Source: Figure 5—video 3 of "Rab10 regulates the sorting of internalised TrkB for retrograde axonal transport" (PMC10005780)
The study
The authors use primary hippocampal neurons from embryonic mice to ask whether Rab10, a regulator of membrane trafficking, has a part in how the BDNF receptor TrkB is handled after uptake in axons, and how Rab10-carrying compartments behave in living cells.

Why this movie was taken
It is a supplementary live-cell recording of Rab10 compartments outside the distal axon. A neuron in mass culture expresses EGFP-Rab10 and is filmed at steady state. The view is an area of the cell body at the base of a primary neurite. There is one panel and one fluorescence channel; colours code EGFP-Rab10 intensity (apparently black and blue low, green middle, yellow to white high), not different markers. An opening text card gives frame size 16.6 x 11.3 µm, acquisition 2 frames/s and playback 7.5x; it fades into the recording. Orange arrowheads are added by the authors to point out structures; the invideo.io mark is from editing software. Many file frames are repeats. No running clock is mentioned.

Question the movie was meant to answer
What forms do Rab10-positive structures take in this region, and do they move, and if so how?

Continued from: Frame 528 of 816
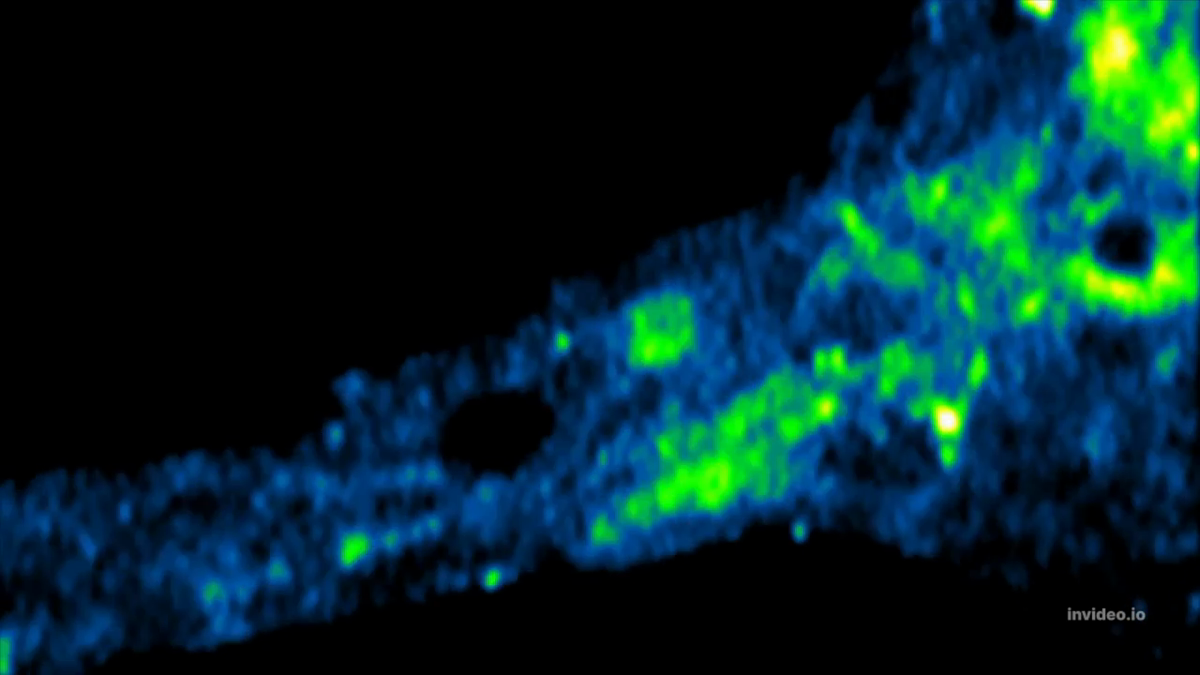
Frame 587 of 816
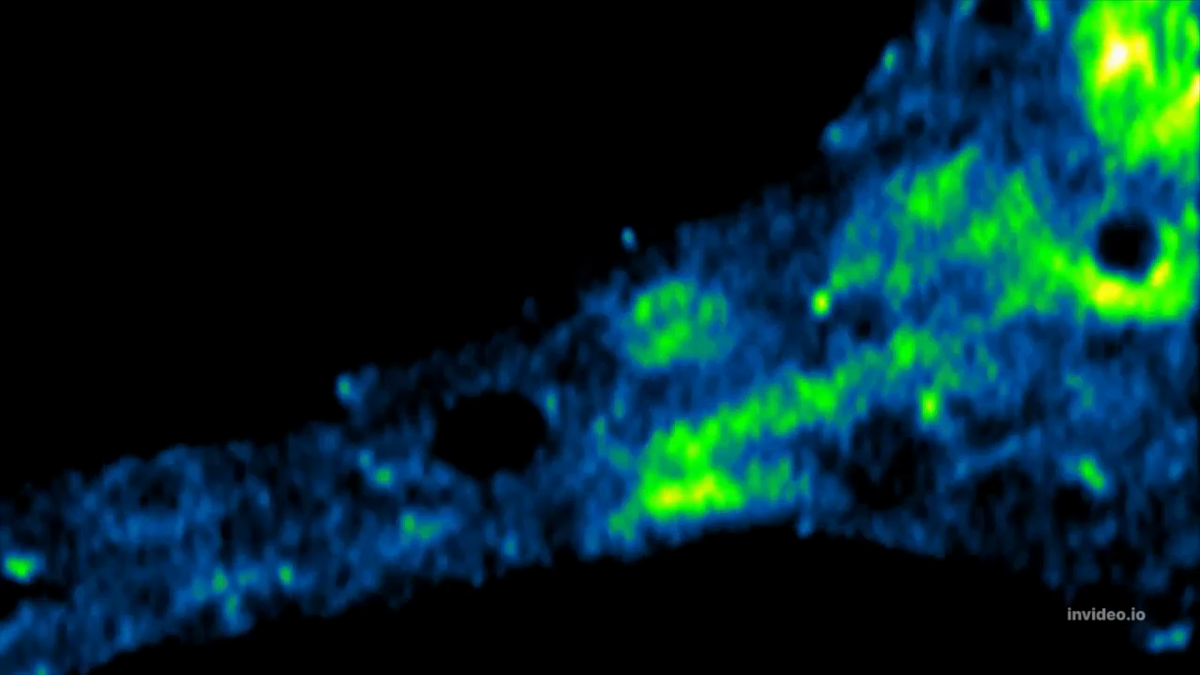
A Rab10 compartment in the soma cycles again between spot and tube, then loses most of its signal. The bright spot holds for about eight seconds, stretches into a tilted rod roughly 0.7 µm long that relaxes and re-forms over the next five, and shifts only about 0.3 µm. In the last one to two seconds it dims to a small punctum, through membrane export, Rab10 release, or tilting or leaving focus. As the rod stretches, a separate short Rab10 rod rests beyond its tail for about two seconds; within a second of its loss, another, tilted the other way, lies about 1 µm deeper and stays for at least three seconds. This may be one carrier pinched from the tube and moved by motors, but no scission is visible and the parent tail persists.

From the membrane beside the round organelle, a curved Rab10 tubule over 2 µm long reaches toward the strand within about a second, then shortens and joins the bright crescent, as a tube drawn out and reeled back might. Nearer the soma margin, another Rab10 spot stays within about 0.5 µm for about seven seconds, probably docked or tethered. The strand toward the round organelle becomes continuous again, so the breakup I read as possible fission more likely reflects a changing membrane network or focus. Neurite carriers come and go without a traceable direction.

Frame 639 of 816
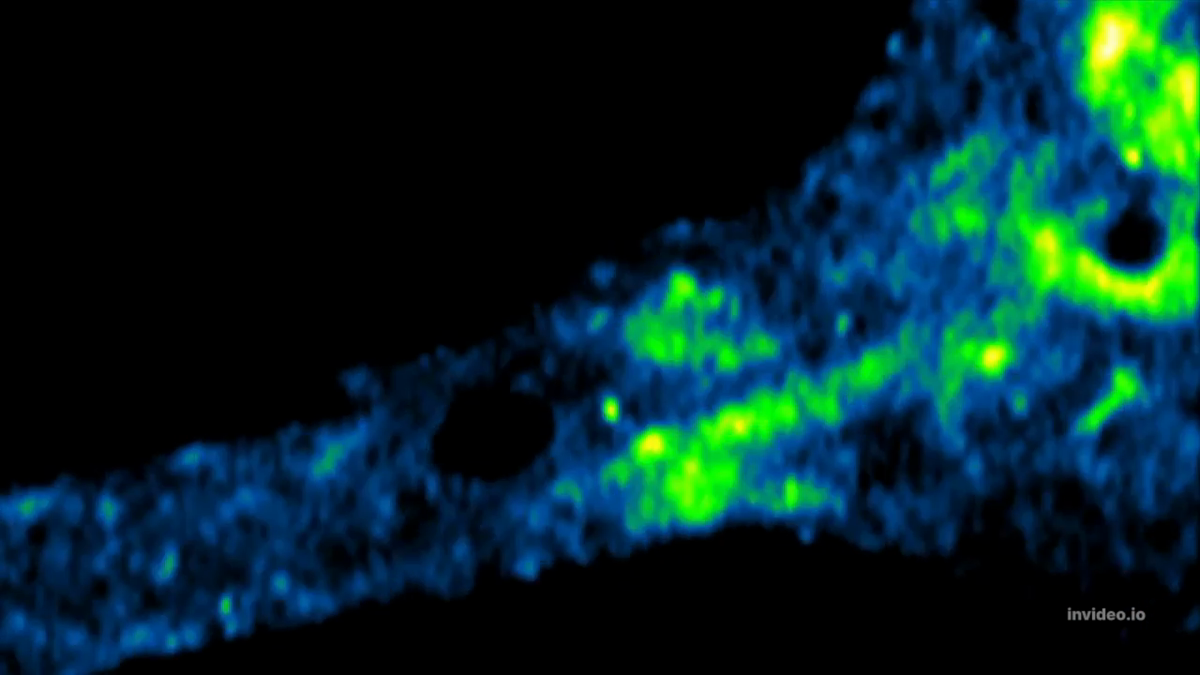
The soma compartment that had dimmed brightens again at the same place within about a second, stays a bright spot for about four seconds, then fades into the neighbouring strand. The recovery makes lasting export of its membrane unlikely and favours a tethered tube tilting or shifting in focus, although refilling with Rab10 is possible.

Next to it, a thin Rab10 tubule about 1.5 µm long glides deeper into the soma, away from the neurite, covering about 2 µm in four seconds before stopping. That is slow for a motor run, and a load, a tether or frequent pauses could explain it. Deep in the soma, a Rab10 spot then holds for several seconds. A short rod appears about 0.8 µm nearer the soma margin while the spot is still there, and within a second a rod about 0.9 µm long spans both sites. That fits a tube held at one point and drawn out by a motor, or two carriers touching end to end.

The strand running toward the round Rab10-free organelle persists, bending and varying in brightness, which favours a lasting membrane network over fission. A bright spot at its deeper end stays put for the final three seconds, perhaps a docked carrier or a budding site. Around the oval, a short rod at its neurite end is gone within about a second.

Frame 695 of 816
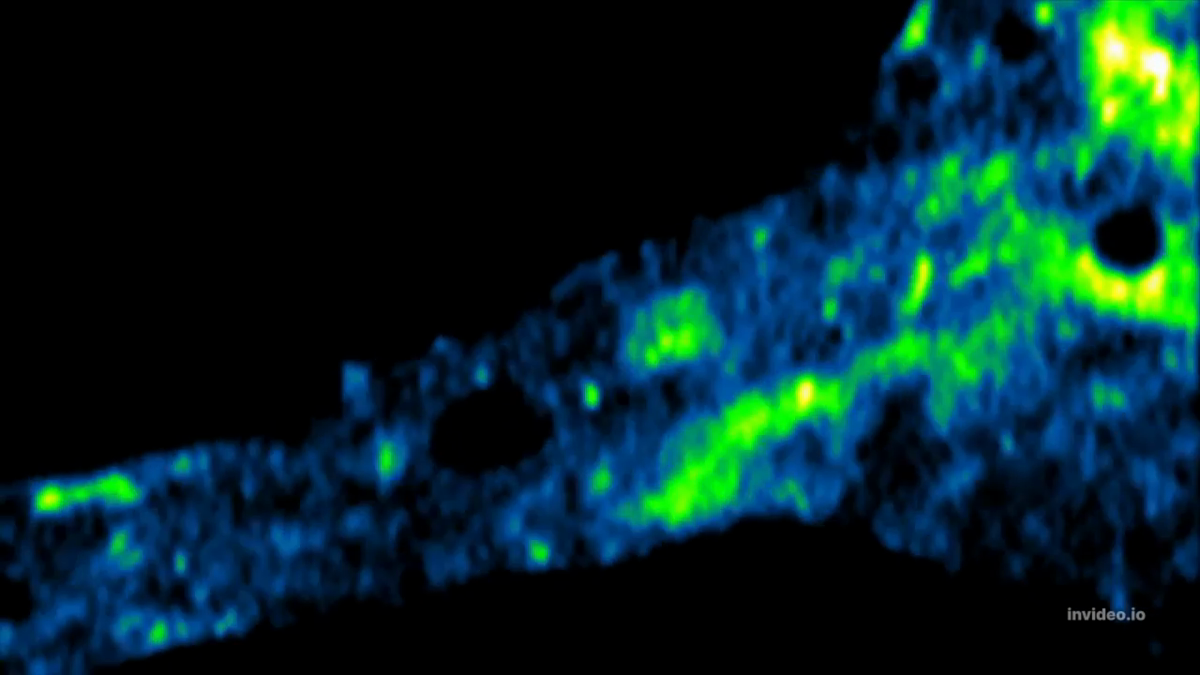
A Rab10 tubule now makes a clear outward run in the neurite. It starts as a short streak on the neurite side of the dark oval and can be followed in every exposure along the neurite margin: its tip advances about 4 µm in three seconds, roughly 1.3 µm/s. It then stops and holds as a rod about 1.5 µm long for the last three to four seconds. A run at steady speed ending in a pause fits a kinesin-type motor towing a flexible carrier that then docks or stalls. The rod keeps its length, so no recoil is shown. It stops where its rear overlaps a Rab10 spot that already lay there, near the resting place of the earlier margin rod, perhaps a shared docking site.

In the soma, the deep rod compacts to a spot within about a second and then fades. A bright Rab10 point creeps along the strand about 2 µm deeper over five to six seconds, away from the neurite, so membrane within or against this network is moving slowly inward. Above the strand, short rods appear and vanish; a later one holds for about four seconds, then is replaced by a more upright rod, through swivelling or exchange. The strand's deep bright spot fades, so any docking there was temporary.

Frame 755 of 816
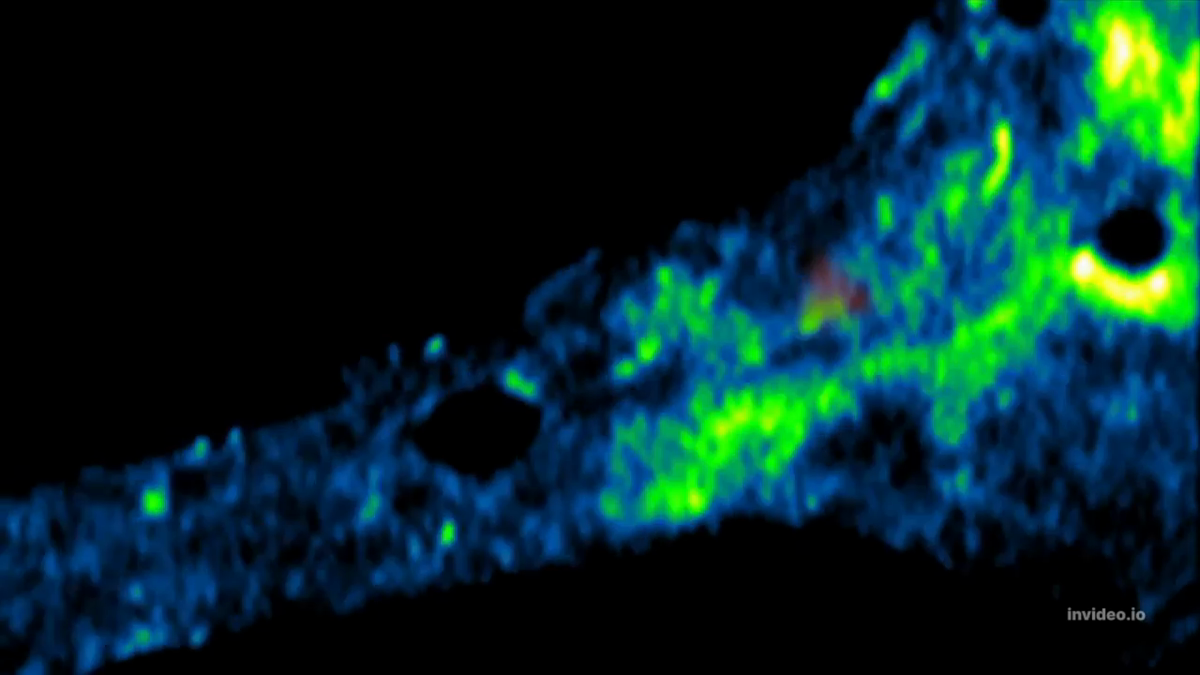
The Rab10 rod paused at the neurite margin resumes its outward run. It rests for about three more seconds, separates from the compact spot at its rear, and within about a second slides past the edge of the recorded area. The spot stays behind, within about 0.4 µm, for the remaining thirteen seconds or so. A spot already lay close to this place before the rod arrived, so it is probably a separate docked carrier that the rod passed, rather than membrane recoiling from it. One carrier leaving while its neighbour stays shows that transport is chosen carrier by carrier.

In the soma, a U-shaped Rab10 tubule about 1.2 µm across appears beneath the round Rab10-free organelle for one to two seconds; a few seconds later one or two thin strands lie against the bright crescent there for about five seconds, perhaps tubules lying along or joining it. A compact Rab10 patch near the neurite base loosens over the last few seconds into puncta and short arms, one of them a tilted rod. The neighbouring strand broadens and forks at its neurite end yet still reaches the organelle, so membranes there are probably remodelling within a lasting network. A curved tubule nearly 1 µm long appears beyond it at the end.

A Rab10 spot or short rod also hugs the oval's soma-side margin for the final few seconds, possibly docked there.

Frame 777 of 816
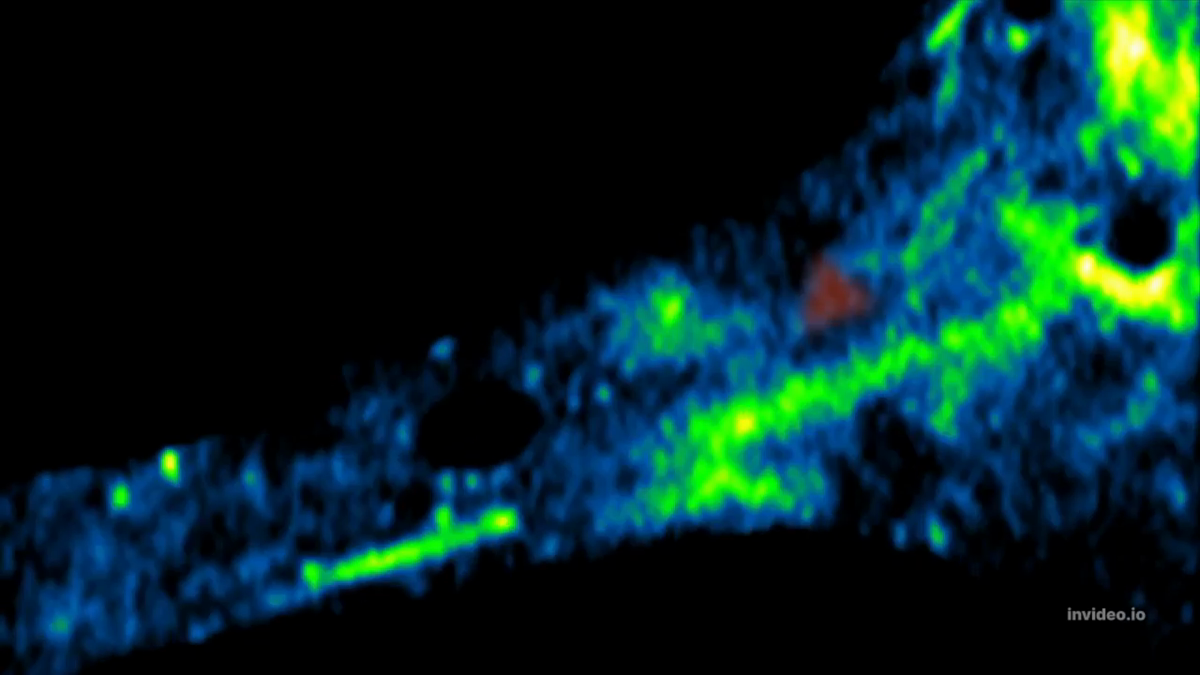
A long Rab10 tubule now leaves the soma and enters the neurite in one sustained run, the clearest directed transport so far. It begins as a roughly 1 µm rod beside the arrowhead, perhaps emerging from the bright spot beneath it, and lengthens within one exposure to about 2.5 µm. Its tip and rear then advance together, about 0.4–1.1 µm per half second, so it travels rather than merely stretches. It passes the dark oval and swings parallel to the neurite margin, still nearly 3 µm long and without a visible pause.

At about 1.3 µm/s, this fits a kinesin drawing it along a continuous microtubule track. In other cells Rab10 recruits KIF13 kinesins to endosomal tubules (PMC9081326), and KIF13B alone moves at about 1.25 µm/s on microtubules in vitro (PMC10404244), but the motor here is unknown. The tubule dims after leaving the Rab10-rich patch, probably partly through lost overlap, and small Rab10 puncta touch its rear as it passes the oval.

Meanwhile, two Rab10 spots farther out shift only about 0.5 µm or less, so bulk flow is unlikely to explain the run. In the soma, a tilted Rab10 rod flashes for about a second where the bright tethered spot had been, and the strand persists as a straighter band.

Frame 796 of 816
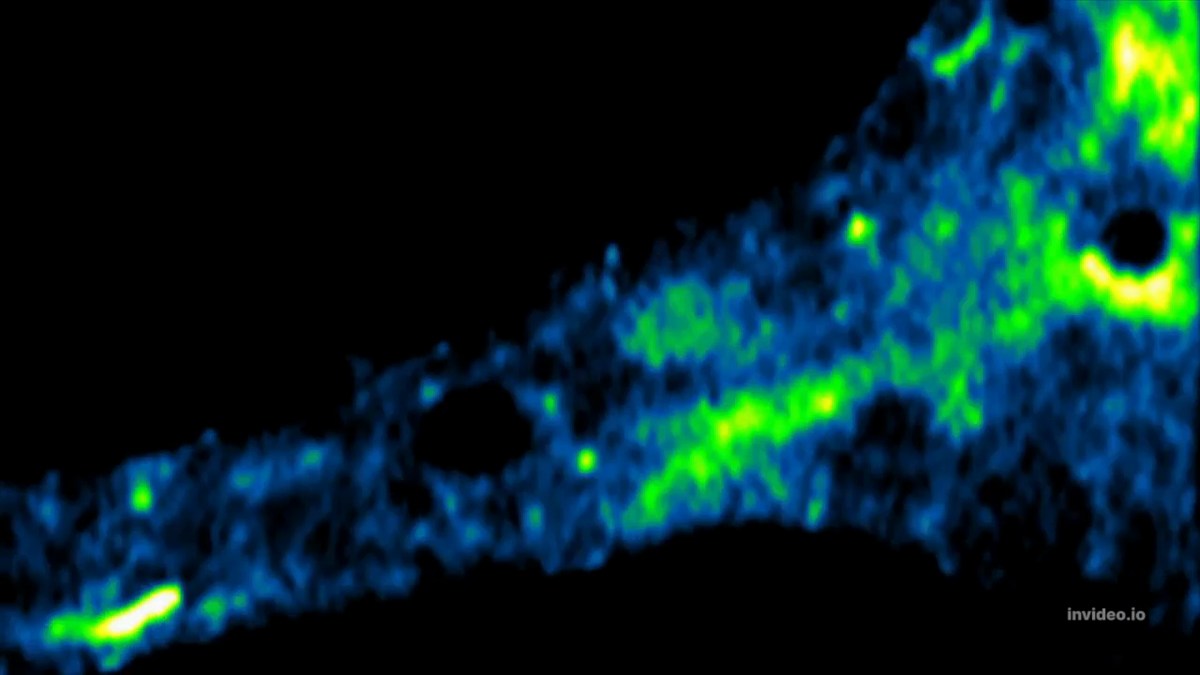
The Rab10 tubule brakes and compacts after entering the neurite. Its tip advances about 1.2 µm in the first half second, then in uneven steps of roughly 0.3–0.6 µm, and stalls for the last two seconds or so while its rear keeps closing in. The tubule shortens from about 3 to 2 µm and brightens, chiefly in its rear half. A leading motor that pauses or detaches while the stretched membrane recoils would produce this; some brightening could come from better focus. Its bend midway probably follows a curved track.

Behind it, the puncta that had touched its rear gather into a Rab10 spot beneath the oval, which drifts about 0.5 µm toward the soma over three to four seconds and is then lost; a similar spot appears about 1.3 µm nearer the soma a second later, possibly the same carrier. Faint puncta briefly lie between spot and tubule, perhaps a thin membrane trail left as the tubule pulled away, but no scission is visible. The outlying pair of spots becomes one that barely shifts as the tubule passes, so transport remains carrier-specific. The soma strand finally grows diffuse near the round organelle.

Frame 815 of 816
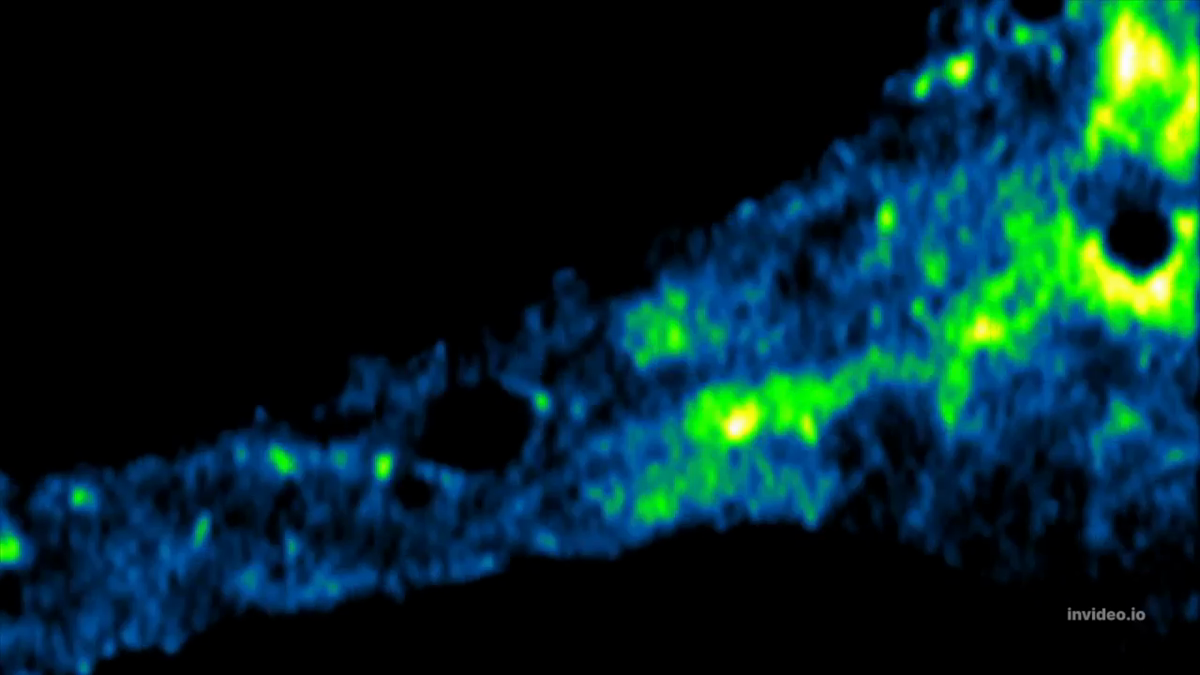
The long Rab10 tubule's run ends without further outward progress. Its tip stops advancing as it shortens to about 1 µm within one exposure, becomes a weak spot by the next, and is barely detectable after that. Recoil accounts for the shortening, but not for such a loss of signal, so most of the membrane probably left focus or dispersed; its destination is not shown.

The nearby Rab10 spot, still for about 2.5 seconds, gives way to a curved tubule about 0.9 µm long, then to a spot that steps outward to roughly 1 µm farther out. This fits a compact carrier stretching, stepping forward and recoiling, though exchange of carriers is possible. The spot now lying on the oval's soma side creeps another 0.5 µm toward the soma over about three seconds, then is lost near the Rab10-rich patch.

The soma strand persists while its bright points shift. Rab10 membranes here thus alternate between spots and flexible tubules, mostly lingering locally, with occasional runs in either direction.

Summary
Rab10 cycles between cytosol and membranes, where it recruits effectors that can link carriers to motors. In this neuron, EGFP-Rab10 marks a persistent membrane network in the cell body, plus mobile spots and flexible tubules passing the neurite base. Times run from frame 343 and count distinct exposures at the stated two per second, because playback is slower before about frame 505; the recording lasts about 104 s.

At about 3 s, a soma tubule about 1.3 µm long made a short run and paused. At about 8–10 s, a tubule entered along the soma margin and ran toward the neurite; by 12 s another had slid deeper into the soma, at roughly 2 µm/s, to the membrane beside a round Rab10-free organelle. From about 14 to 60 s, Rab10 membrane mainly reshaped locally, switching between spot and rod, as tethered tubes pulled and released would, while one thin tubule crept inward. At about 67–71 s, a neurite tubule ran outward at about 1.3 µm/s, paused for about 5 s and left the recorded area. The clearest run began at about 90 s: a tubule up to 3 µm long left the soma at about 1.3 µm/s, slowed and shortened in the neurite, stalled near 98 s and was lost by about 101 s. Motors on microtubules probably drive these runs, but neither is labelled.

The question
The movie answers clearly that Rab10 structures include compact spots, straight or curved tubules about 1–3 µm long, and larger, patchy or strand-like soma membranes (frames 369, 482, 695, 815). It also shows that some tubules move: they pause, bend, swivel, lengthen and shorten, with occasional runs of about 1–2.4 µm/s. Toward-neurite runs appear at 387–401 and, most convincingly, 759–791; outward movement within the neurite appears at 669–681 and again near 703. Movement into the soma is supported at 363, at 405–413 and, more slowly, at 587–603.

How they move is only partly answered. Half-second sampling in one focal plane leaves many identities, fusions and fissions uncertain. One neuron cannot establish typical speeds or directional bias, nor does this view identify the neurite or TrkB cargo.

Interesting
1. Rab10 tubules cycle between spot and rod in place (482–639), and the longest runner shortened and brightened as it stalled (777–799). Stretched membrane may recoil when motors detach while one end stays tethered. The earlier neurite runner kept its length through its pause, so recoil is not universal, and one soma spot dimmed and recovered in place, which favours tilting or focus for some of these changes. I am moderately sure of the shape cycling but unsure of the cause. Fast volumetric imaging with labelled microtubules, plus acute kinesin or dynein inhibition, could test it.

2. Rab10 membrane forms a lasting, uneven crescent against a round Rab10-free organelle, bright mainly on one side (369–815). An inbound tubule ended at it, and curved tubules reached toward it or lay against it, so it could be a contact or docking zone, or simply crowding. The association is clear; its function is not. Lipid-droplet, lysosome and ER markers, followed by electron microscopy, could identify it.

3. A soma strand persists while its bright points and forks change; one bright point crept about 2 µm inward along it (643–667), and the long outbound tubule arises nearby. The strand may be a sorting network with exit sites; this is tentative. Golgi and recycling-endosome markers, with photoactivated Rab10 in the strand, could show whether tubules leave it.

